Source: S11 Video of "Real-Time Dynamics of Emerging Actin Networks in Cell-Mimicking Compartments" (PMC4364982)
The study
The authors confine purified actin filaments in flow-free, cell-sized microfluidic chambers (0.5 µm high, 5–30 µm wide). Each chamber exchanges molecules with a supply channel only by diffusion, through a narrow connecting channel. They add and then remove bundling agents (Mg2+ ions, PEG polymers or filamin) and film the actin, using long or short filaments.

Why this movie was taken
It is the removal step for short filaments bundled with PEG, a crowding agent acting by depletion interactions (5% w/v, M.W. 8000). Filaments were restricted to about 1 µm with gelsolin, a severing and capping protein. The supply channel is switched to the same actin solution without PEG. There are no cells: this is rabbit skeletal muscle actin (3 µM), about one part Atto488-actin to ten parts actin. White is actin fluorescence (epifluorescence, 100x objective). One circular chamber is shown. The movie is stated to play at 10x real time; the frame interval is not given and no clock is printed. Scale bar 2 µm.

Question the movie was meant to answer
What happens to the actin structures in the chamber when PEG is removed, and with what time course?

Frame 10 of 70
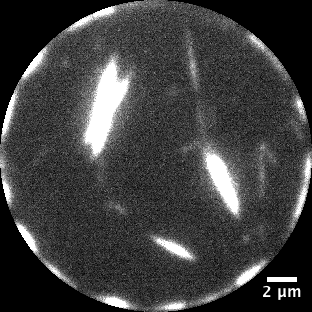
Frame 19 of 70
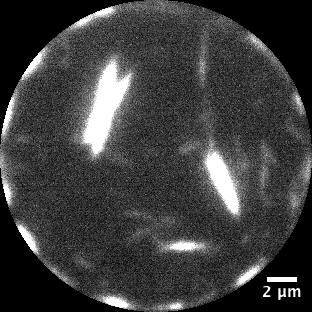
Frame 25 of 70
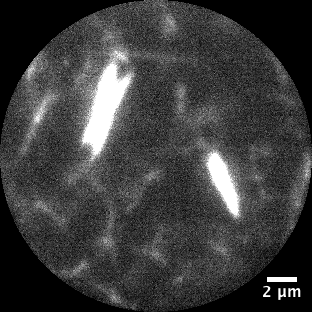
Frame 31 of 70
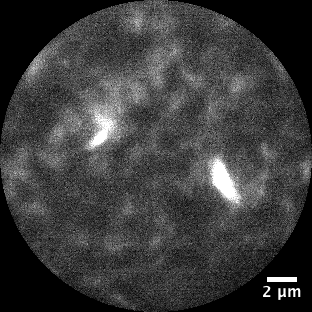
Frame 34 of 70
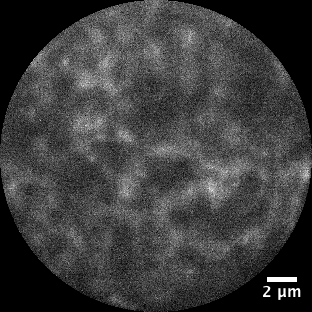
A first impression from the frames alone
Long lag, then near-synchronous runaway collapse of both large spindles. Seen: both large spindles keep their outlines and unsaturated surrounding glow until about frame 27. They begin losing material together at 28, and both are gone by 33, so most of the loss takes about three frame steps. PEG leaves by diffusion and should fall smoothly, so smooth erosion might be expected. Inference: cohesion per filament depends steeply on PEG and on the number of neighbours, so each lost filament loosens the next. The synchrony of two separate bodies of different size points to a shared PEG threshold. The more massive notched spindle collapses slightly first, so mass alone does not set stability.

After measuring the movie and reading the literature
Big actin bundles linger, then dissolve abruptly together
When a crowding polymer was washed out of one tiny chamber, its two large actin bundles kept their outlines while smaller bundles vanished first, and then both melted into loose filaments within about three movie frames.

The deciding tests cannot be run here: PEG was not imaged, it was not lowered in steps, and only one chamber was filmed. What can be said is what 2 of 2 large spindles did in 1 of 1 chamber.

Short actin filaments had been packed by PEG into dense spindles and wall patches, and PEG was then removed. Through frames 9-22 both large outlines vary by only 1-2% with no decline. They then fall from 90% to 10% of their area in 2.2 and 3.0 frames, with half-times at frames 30.4 and 31.2. Slight shortening of the notched spindle comes first. The reported lag and near-synchronous collapse are therefore there.

The cores are clipped to white, so outlines alone could mislead. The unclipped glow stays roughly level, though 10-20% hidden loss is possible. The haze of freed filaments has made about 22% of its final rise by frame 29, by when the wall patches and small spindle have gone, and reaches 94% at frame 35. Most release is late, but it takes 5-6 frames, slower than the outlines suggest.

The interpretation is only partly supported. Bundling by PEG has a known onset concentration, is reversible and shows hysteresis, and PEG should be nearly uniform inside the chamber. Two bundles could thus share one falling PEG level. Several results speak against the wider claim. The small spindle goes about 9 frames earlier and wall patches go at frames 17-24, roughly right and lower side first, so no single threshold fits all. PEG may clear in 22 s by a one-dimensional estimate or in 89-428 s through the narrow inlet, so late escape from packed cores after PEG has gone remains possible. Runaway feedback is untested, and two bodies cannot exclude coincidence.

No other movie repeats it. Long-filament PEG networks lose their poles one by one, during a brightness drop. Magnesium clusters fray gradually and filamin clusters persist.

Fig 3b shows this chamber: both spindles at 5 min, none at 10 min. Matching panels to frames implies roughly 21-25 s per frame, which conflicts with the stated 10x speed. Averaged curves in Fig 5f lag and plateau, though big bundles fall smoothly, and the authors could not fit PEG cluster disassembly by first-order steps. Depletion-held virus spindles also dissolve near a defined point. What is left as new is the frame-by-frame timing in one chamber: a modest new case of known threshold behaviour.

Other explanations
1. Kinetic trapping: PEG is nearly gone and tightly packed filaments escape late. For: 1-D clearance in 22 s; the authors say diffusion does not limit the rates; larger bodies last longer. Against: the 1-D estimate ignores the narrow inlet; two bodies of unequal size would need similar release times. About 0.25. The movie cannot separate this from the main explanation.
2. Steady core thinning hidden by saturation. For: cores are clipped; outer halo may drift 10-20%; release by the background takes 5-6 frames against 2-3 for outlines. Against: the background has only about 22% of its rise by frame 29, after the small bundles and patches had gone. About 0.1 as sole cause; clipping very probably sharpens the curve.
3. Position relative to the inlet. For: wall patches on the right and lower side tend to go earlier than upper and left ones, and the notched spindle leads by 0.8 frame. Against: if the inlet is at the top, as the bright streak there suggests, the far side goes first, the wrong way round; internal equalisation takes under 1 s. About 0.05.
4. Focus, bleaching or display step. Against: no matching step in chamber mean, freed filaments stay visible, no repeated frames. Under 0.03.
5. Coincidence of timing in two bundles. Not excluded at n = 2; it could be added to 1 or 2.

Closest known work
Nearest: PMC4364982 (source, opened): the same chamber as stills and non-first-order averaged kinetics. Left as new: frame-by-frame collapse times for 2 spindles and the earlier loss of 1 smaller one and the wall patches.
PMC6432226 (review, opened in part): reports earlier work that PEG bundles actin above a critical onset, reversibly, with hysteresis on dissolution; also reviews theory of discontinuous unbundling of crosslinked bundles. Same mechanism; no time course of single bundles on PEG removal in the passages read. The primary paper it cites was not opened.
PMC4995677 (opened in part): spindle-shaped droplets of 1.2 um virus rods held by a depletant dissolve reversibly near a defined temperature (within 0.5 C). Same kind of threshold; different rods and depletant, and it passes through round droplets, not seen here.
PMC4556452 (opened in part): Mg2+-bundled actin stays bundled for hours after removal; different agent.
PMC5187503 (abstract only): abrupt transition to bundled networks in assembly, not removal.

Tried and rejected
Steady loss hidden by saturation was tested with halo and free-pool measures: most release is late, though slower than the outline implies. Repeats: S5 loses 4 measured poles at about frames 62-63 (upper right), 63-64 (right), 67-68 (left) and 69-70 (lower right), after long gradual shrinkage; chamber mean falls from 85 to 64 over frames 58-61, so sharpness cannot be trusted, and the timing does not support synchrony. S8: spindle growth is slow. S10 frays gradually; S12 does not dissolve. A 2-D diffusion simulation returned nothing and is not used. 'Mass does not set stability' was set aside: the notched spindle leads by only 0.8 frame and is split, while smaller objects go earlier. An earlier draft said wall-patch loss had no simple gradient; the sectors do show a rough one, now reported.

